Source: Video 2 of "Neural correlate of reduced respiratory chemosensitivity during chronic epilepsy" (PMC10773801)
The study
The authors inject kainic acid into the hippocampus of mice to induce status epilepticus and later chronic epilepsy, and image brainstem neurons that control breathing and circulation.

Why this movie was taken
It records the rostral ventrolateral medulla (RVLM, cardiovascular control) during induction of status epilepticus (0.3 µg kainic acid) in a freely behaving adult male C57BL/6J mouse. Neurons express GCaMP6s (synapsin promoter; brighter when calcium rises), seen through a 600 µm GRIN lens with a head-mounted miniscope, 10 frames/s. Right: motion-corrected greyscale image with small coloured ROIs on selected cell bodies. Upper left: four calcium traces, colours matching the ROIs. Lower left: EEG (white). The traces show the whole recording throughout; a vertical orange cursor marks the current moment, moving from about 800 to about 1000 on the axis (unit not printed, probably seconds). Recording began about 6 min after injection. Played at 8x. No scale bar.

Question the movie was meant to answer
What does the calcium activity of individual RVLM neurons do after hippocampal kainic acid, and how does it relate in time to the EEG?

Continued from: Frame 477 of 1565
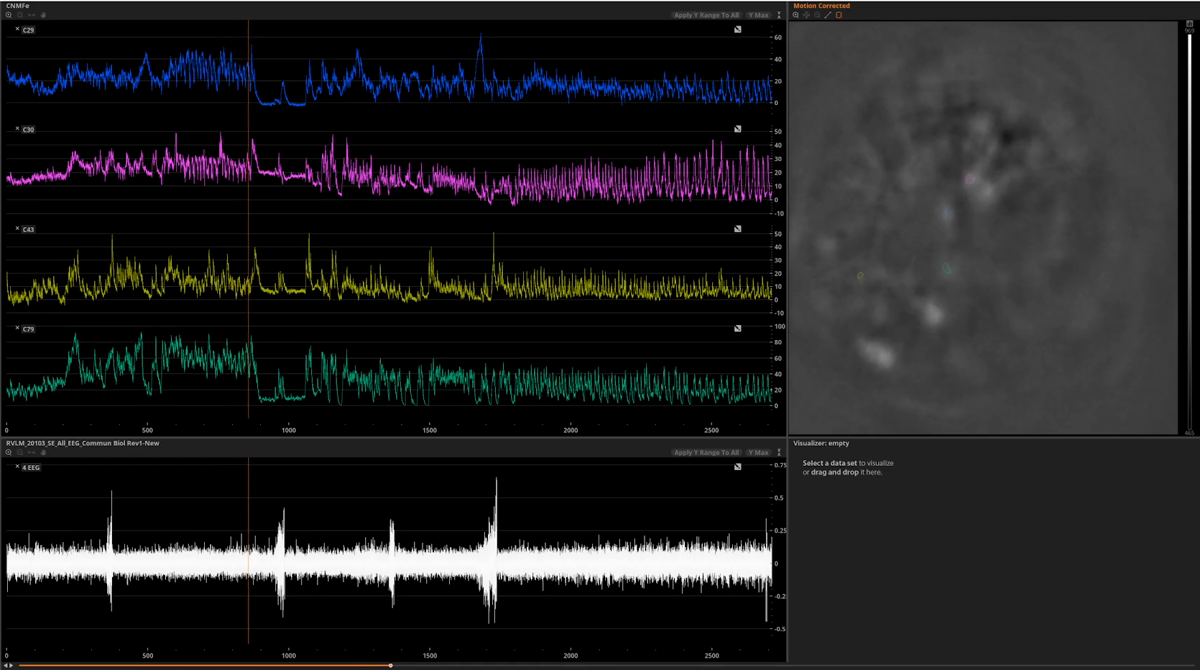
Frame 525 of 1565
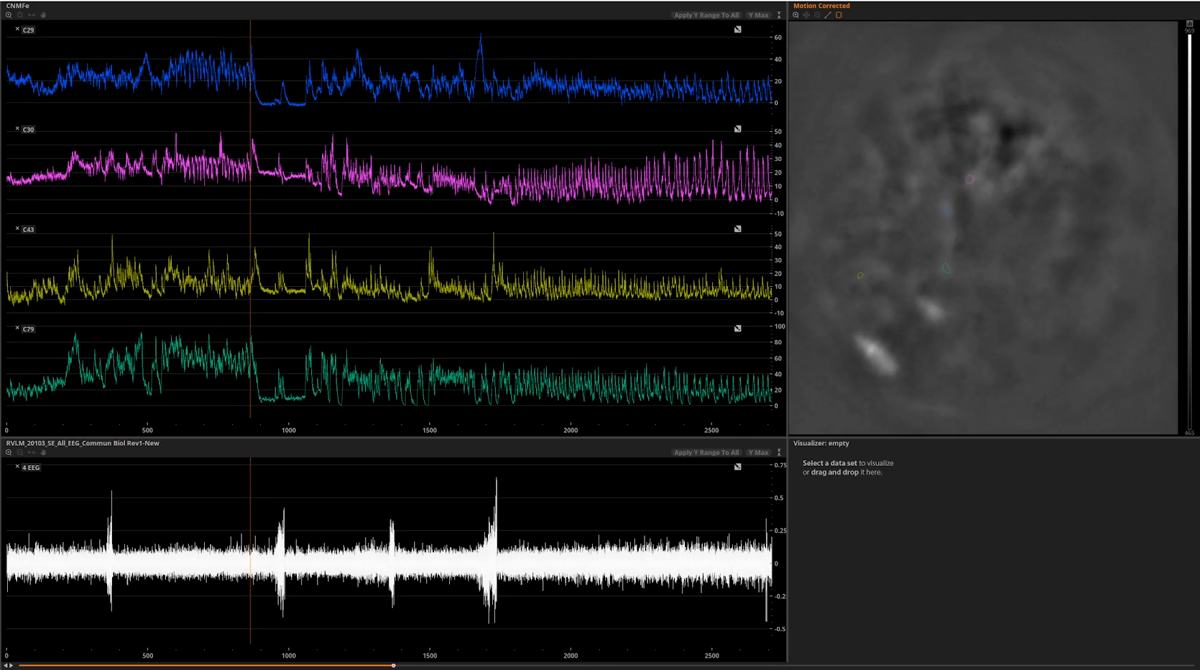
The brainstem is displaced once more after about 5 s of relative stability, while C29 and C30 sink to a deep trough. Over the last two image refreshes, about 3 s, the elongated neuron becomes longer, narrower and brighter, and its neighbour, the cell next to C30, C30 itself and the round cell above C43 dim. Vessel-like lines above C43 and texture across the field shift by about as much as in the largest earlier displacement and in the same directions, so the sudden switch is chiefly mechanical. A GRIN lens can turn a small tilt or focus change into such stretched cell shapes.

The traces add a real contrast between neurons, within the limits set by that movement. C29 drops to its lowest level of the active phase and C30 dips with it, whereas C79 rises strongly and C43 stays low. Weaker drive to C29 and C30 with renewed drive to C79 would explain this. The EEG stays at low amplitude, so no large cortical discharge accompanies the change.

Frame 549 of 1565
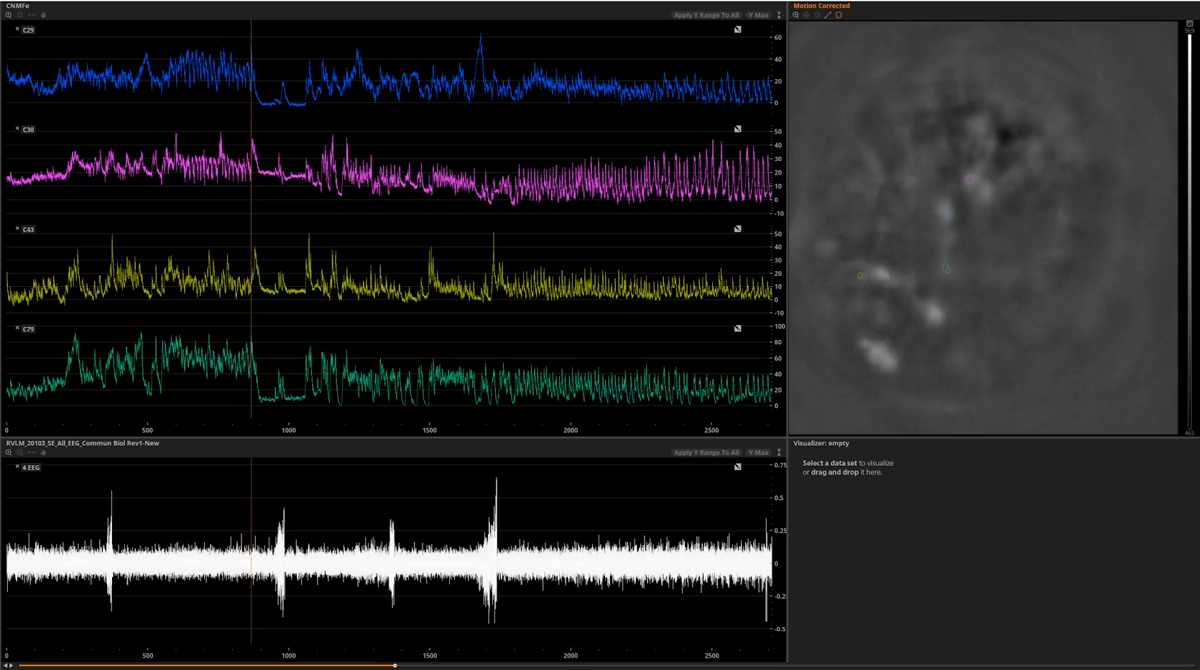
The medullary neurons surge together within about 3 s of recording, at the end of their active phase. C29 brightens beyond any earlier level as its trace makes a sharp last peak. C79's trace also reaches its last peak, and C30 begins a steep rise. A cell between C43 and the elongated neuron's neighbour brightens most, mainly in the final refresh. C43 itself rises only a little. The EEG stays at low amplitude, so no large cortical discharge accompanies the surge. A strong shared burst of excitatory input, or a sudden loss of inhibition, could produce it.

The tissue returns from its displacement at the same time. That accounts for the elongated neuron dimming and shortening, and for much of the recovery of the cell next to C30 and the round cell above C43. It does not account for C29 and the cell near C43, which exceed the levels they had when the tissue was last in this position. A faint band joining the neighbour to the cell near C43 could be a neuronal process, but this view cannot establish a connection.

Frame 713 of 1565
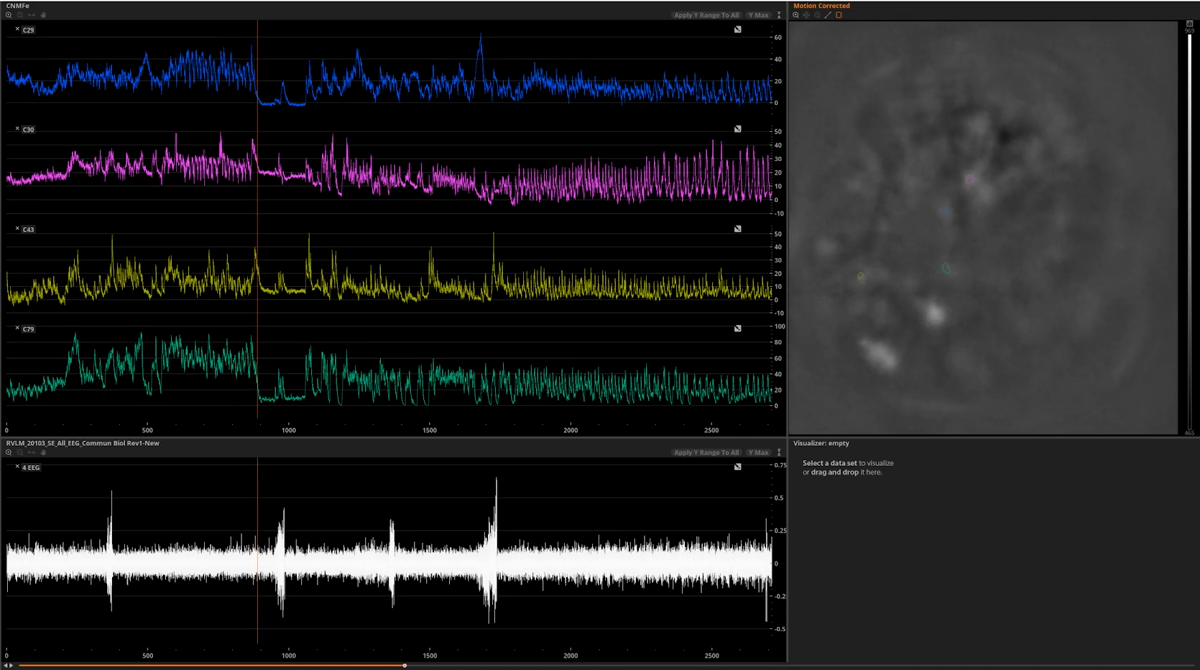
The drop in medullary calcium begins, and the neurons peak and fall in sequence over about 20 s. C29 dims first, losing about half of its gain within 6 s, and C79 declines steadily from its last peak. C30 peaks near 870 and the bright cell beside C43 at about the same time, C43 follows near 880, and the elongated neuron's neighbour near 884, before each declines. By the end the cell beside C43 has faded completely and the tissue between the dark vessels is losing brightness too, so the loss extends beyond the traced cells.

The large repeated displacements have stopped and the elongated neuron keeps its shape, so movement explains this poorly. Withdrawn excitation or active inhibition, perhaps from baroreflex circuits, could silence the cells. Staggered peaks followed by silence would also fit a spreading depolarization. In mouse hippocampus, kainic acid evokes a spreading calcium wave with no consistent EEG sign (PMC4770289), so the low-amplitude EEG here does not exclude one, but no travelling front is visible. The next large EEG discharge is roughly a minute away. The change precedes it, but the order alone does not show that it causes it.

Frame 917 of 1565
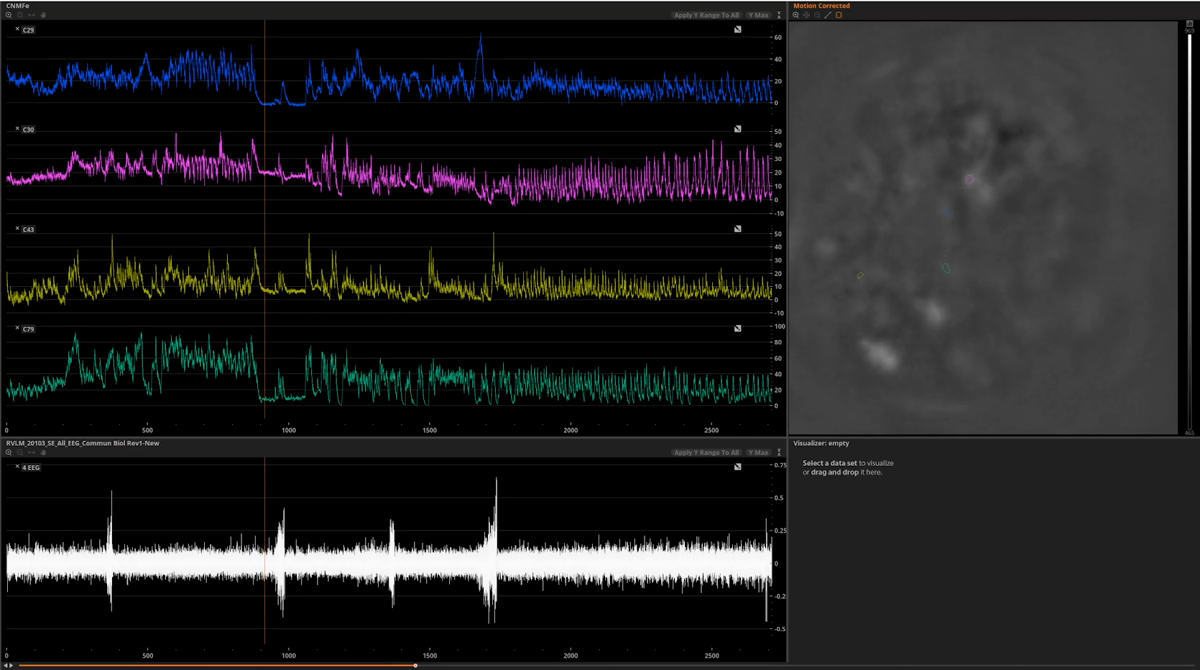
The medullary neurons finish their decline and settle into a quiet state. For the first 10 s or so, C43 and C79 are still falling and C29 loses its last signal. From about 900 all four traces are low and nearly flat, with C30 holding a raised plateau, which could be an extraction baseline and need not mean steady firing. Dark vessels now stand out less against their surroundings, so signal in the nearby tissue, probably from neuronal processes, has fallen across the field. The EEG keeps its usual low amplitude, so there is no matching cortical silence.

The elongated neuron's neighbour fades gradually, much more slowly than GCaMP6s decays, which suggests slowly falling drive. The elongated neuron and the round cell above C43 keep constant brightness. That may be resting fluorescence and need not mean they are firing.

The tissue is also mechanically still, without the repeated displacements of the active phase. The mouse may have stopped moving, as in the behavioural arrest that kainic acid can cause, or its breathing may have become shallower. Quiet neurons and still tissue could thus belong to one change of state, though the animal is not in view.

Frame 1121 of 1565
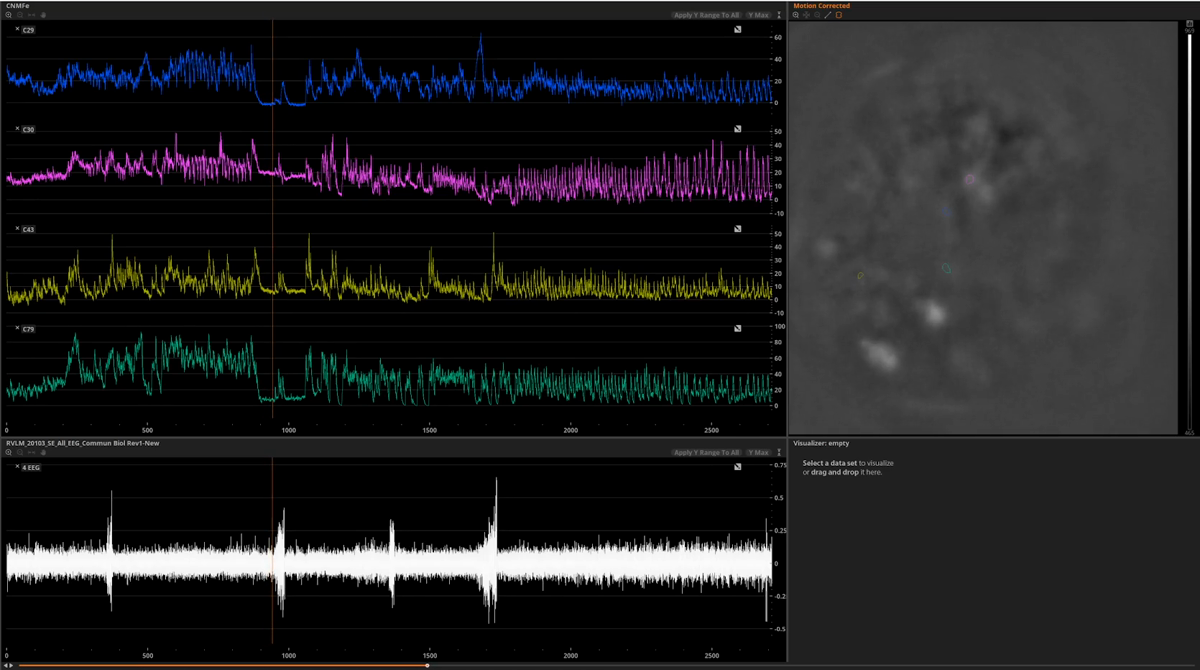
The traced medullary neurons stay quiet for roughly another 27 s, even though the next large EEG discharge is now only seconds away. All four traces remain low and nearly flat, with C30 still on its plateau. If the seizure were building up in the hippocampus, this build-up has not yet visibly re-excited these cells.

One unlabelled neuron departs from the pattern. The elongated neuron's neighbour reaches its minimum near 921, then brightens gradually over the second half and regains a compact bright core. Its earlier fade was therefore reversible. The elongated neuron does not change, the tissue stays still, and the dark lines keep the same contrast, so focus drift is an unlikely cause. The neighbour probably receives slowly increasing excitation or loses inhibition, but GCaMP6s cannot separate these. At the very end the round cell above C43 also starts to brighten slightly.

The recovery occurs before the discharge becomes obvious in the EEG, but one cell's rise cannot show that the brainstem leads the seizure.

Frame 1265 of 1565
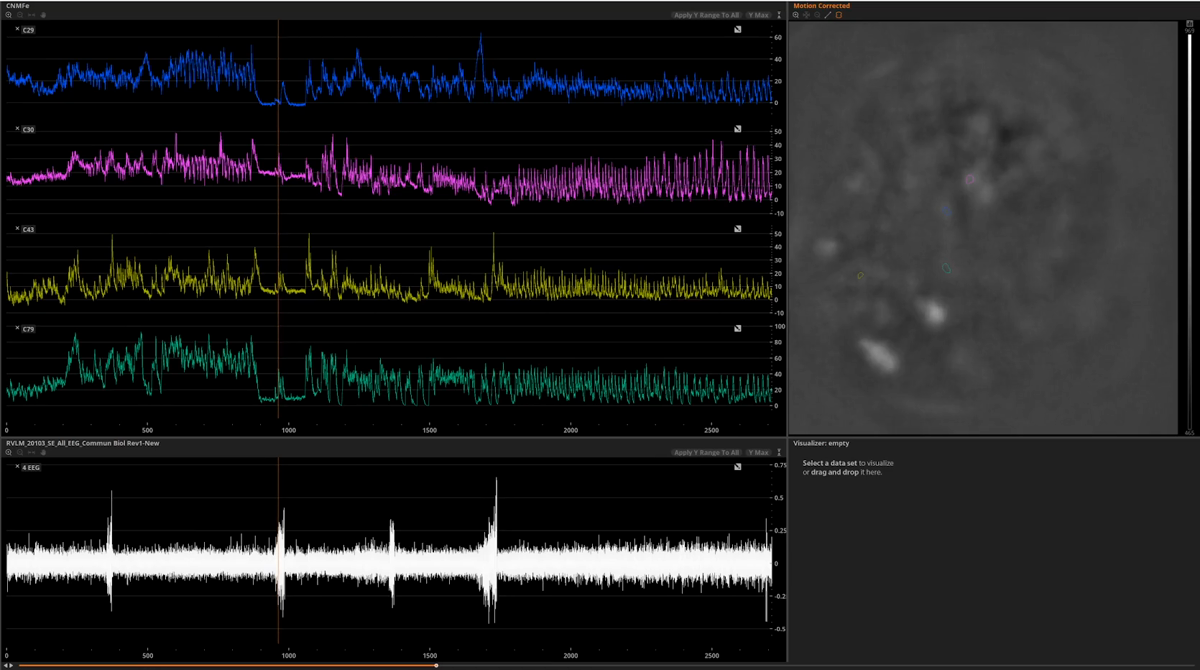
The EEG enters its next large discharge, building from about 951, and the quiet medullary field responds within a few seconds of that onset. Even before it, the round cell above C43 brightens steadily from about 942, while its neighbours do not, so drive to that neuron rises ahead of the visible EEG change. Then, near 951, the elongated neuron's neighbour brightens in one step, C29 lifts slightly, C79's trace makes a small pulse, and the tissue around the dark vessels brightens across the field. The tissue does not move at this moment, so this is probably a brief calcium surge reaching many neurons and their processes. It fades over the next 8 s or so, although C29 keeps most of its small gain.

Such a surge fits seizure activity arriving through polysynaptic pathways, but the compressed time axis cannot give a latency better than about 4 s. In the last refresh the elongated neuron lengthens and brightens and the round cell dims, so slight movement may be starting. At the cursor, traces of C30, C43 and C79 stand at the edge of a sharper rise.

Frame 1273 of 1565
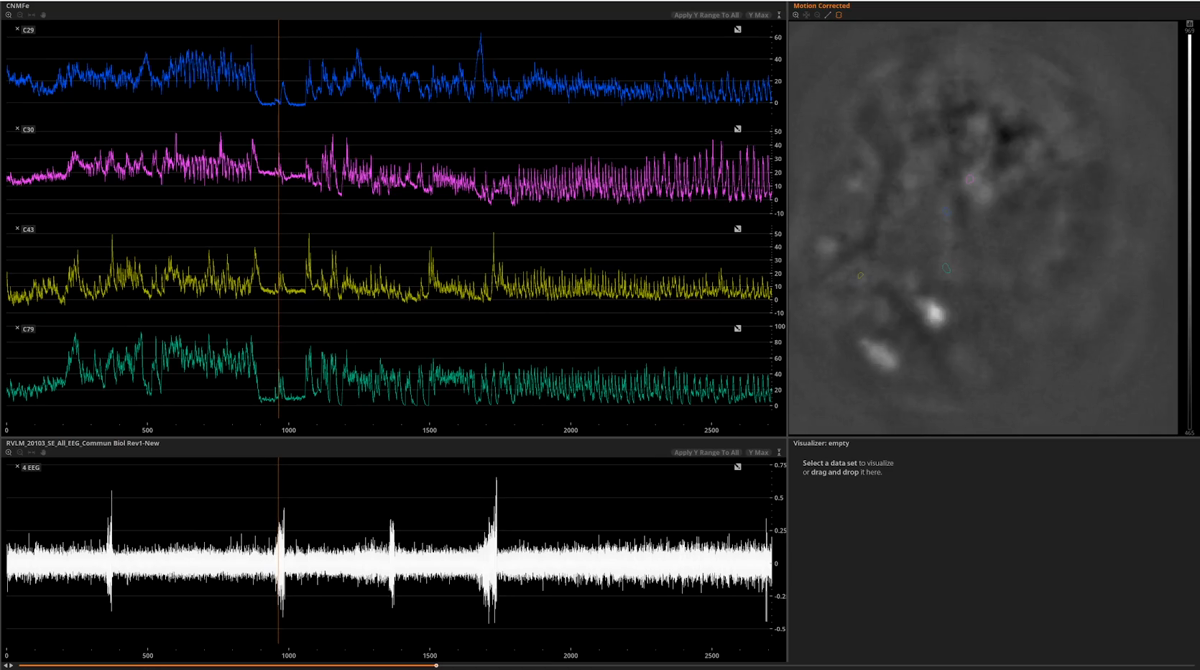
The seizure now drives a strong, field-wide calcium surge in the medulla, within one image refresh. The traces of C30, C43 and C79 all spike here, C79 most, while C29 stays near its quiet level, so the drive reaches some neurons and spares at least one. The elongated neuron's neighbour brightens sharply at its core. The elongated neuron keeps its shape and brightness.

Branching dark lines, probably blood vessels, stand out beside the cell above C43 and between C43 and the two bright neurons, and the dark patches beyond C30 deepen. These dark structures keep their positions, and the tissue moves far less than in the displacements of the active phase. A rise of calcium in the surrounding neuronal processes would make light-absorbing vessels stand out in just this way. More blood in the vessels, from a seizure-driven rise in pressure, could add to it, but would not by itself make C30, C43 and C79 brighter.

The spike comes about 10 s after the EEG began to grow and is larger than the first small surge, so recruitment probably builds as the discharge does.

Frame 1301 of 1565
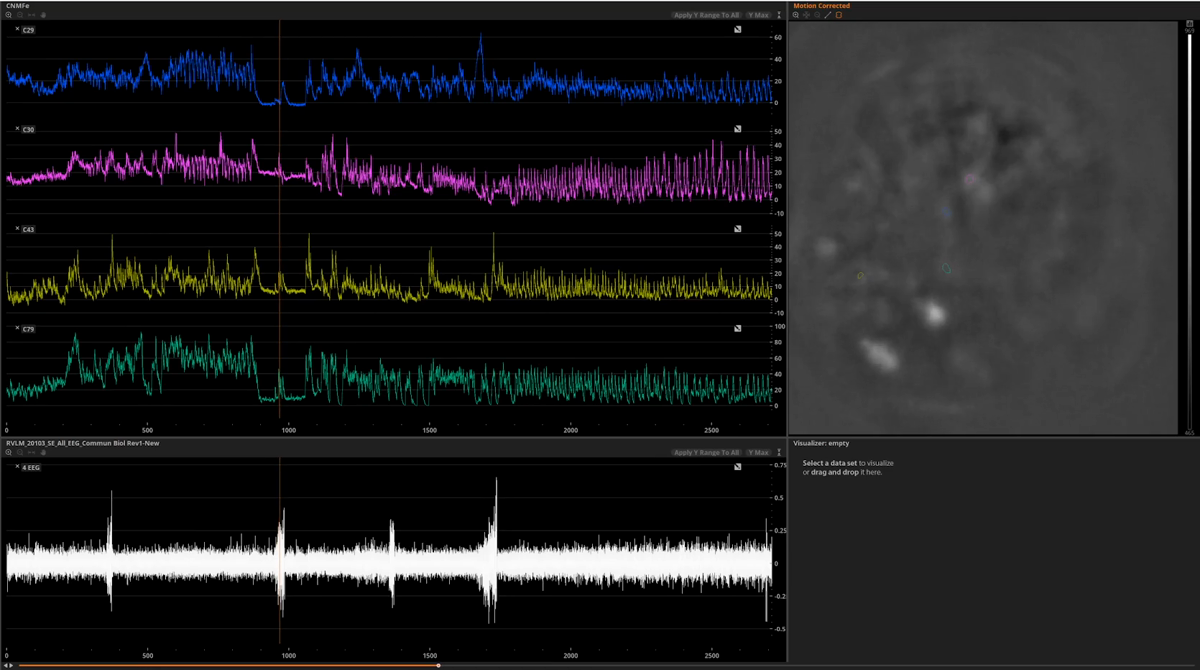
The medullary calcium surge decays over about 3.5 s of recording, while the EEG discharge continues. The traces of C30, C43 and C79 come down from their shared spike, though C79 stays above its quiet level. C29 remains near baseline and has not yet been recruited. In the tissue, the branching dark lines above C43 and the dark patches beyond C30 lose contrast without changing place, so signal in the surrounding neuronal processes is probably falling with the cells.

The elongated neuron's neighbour loses much of its bright core, mostly in the first half, and the elongated neuron changes little. This speed fits GCaMP6s clearing after a short burst of firing. It is also too quick for sustained vessel dilation to be the main cause.

The discharge in the EEG therefore does not hold the medulla in continuous excitation. It reaches these cells as a brief burst, perhaps because the relays fire in volleys or because inhibition follows each one. The elongated neuron and the vessels barely shift, so movement contributes little here.

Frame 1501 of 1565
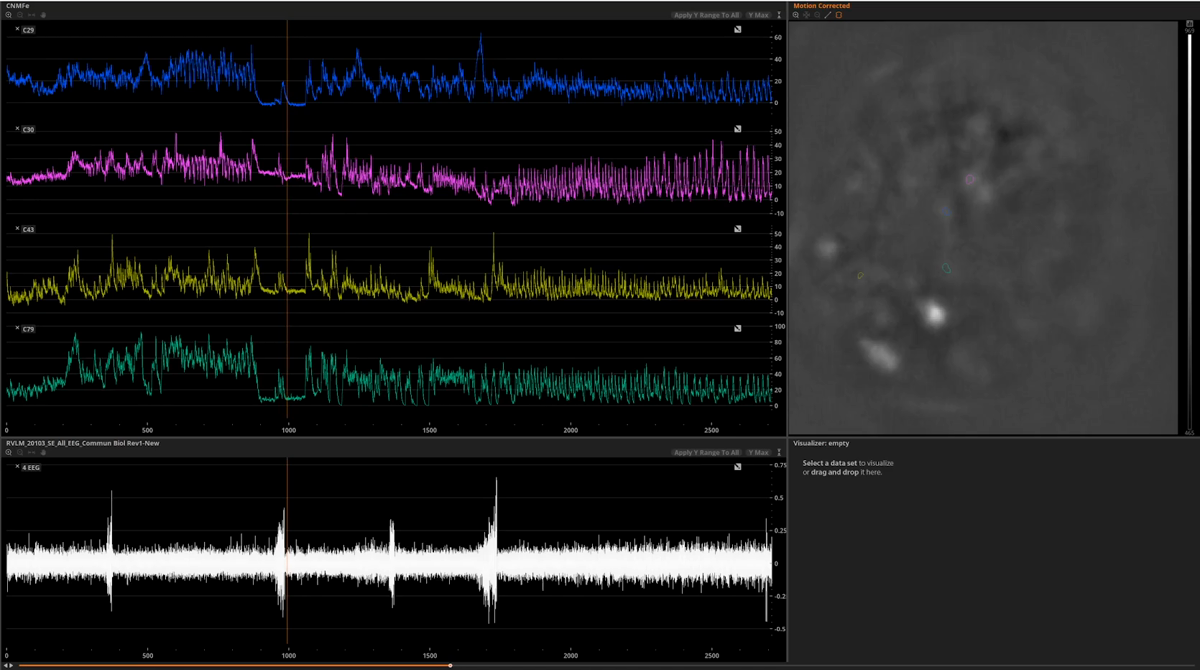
The seizure re-excites the medulla in further bursts as the EEG grows to its peak near 982 and ends near 986, but the response in the traced cells does not outlast it. A weaker field-wide surge comes near 970 and another near 977. C79 and C43 make a second peak near 978, and C29 now responds for the first time with a clear rebound, about 25 s after the EEG began to change. C30 shows little in this later burst. In the tissue C29 brightens around mid-interval and then fades slowly.

Unlike the earlier surges, these come with brief displacements of the tissue near 969 and 976, perhaps because the seizure moves the animal, so movement may contribute. C29's smooth rise and decay over some 15 s is still better explained by calcium.

The elongated neuron's neighbour reaches its highest brightness near 981 and stays bright after the burst. The round cell above C43 also brightens and stays bright, while the elongated neuron dims slightly. Tissue contrast and the traces are back near quiet levels by about 990. The seizure probably recruits selected cells through polysynaptic excitation, and that drive then ends or inhibition returns.

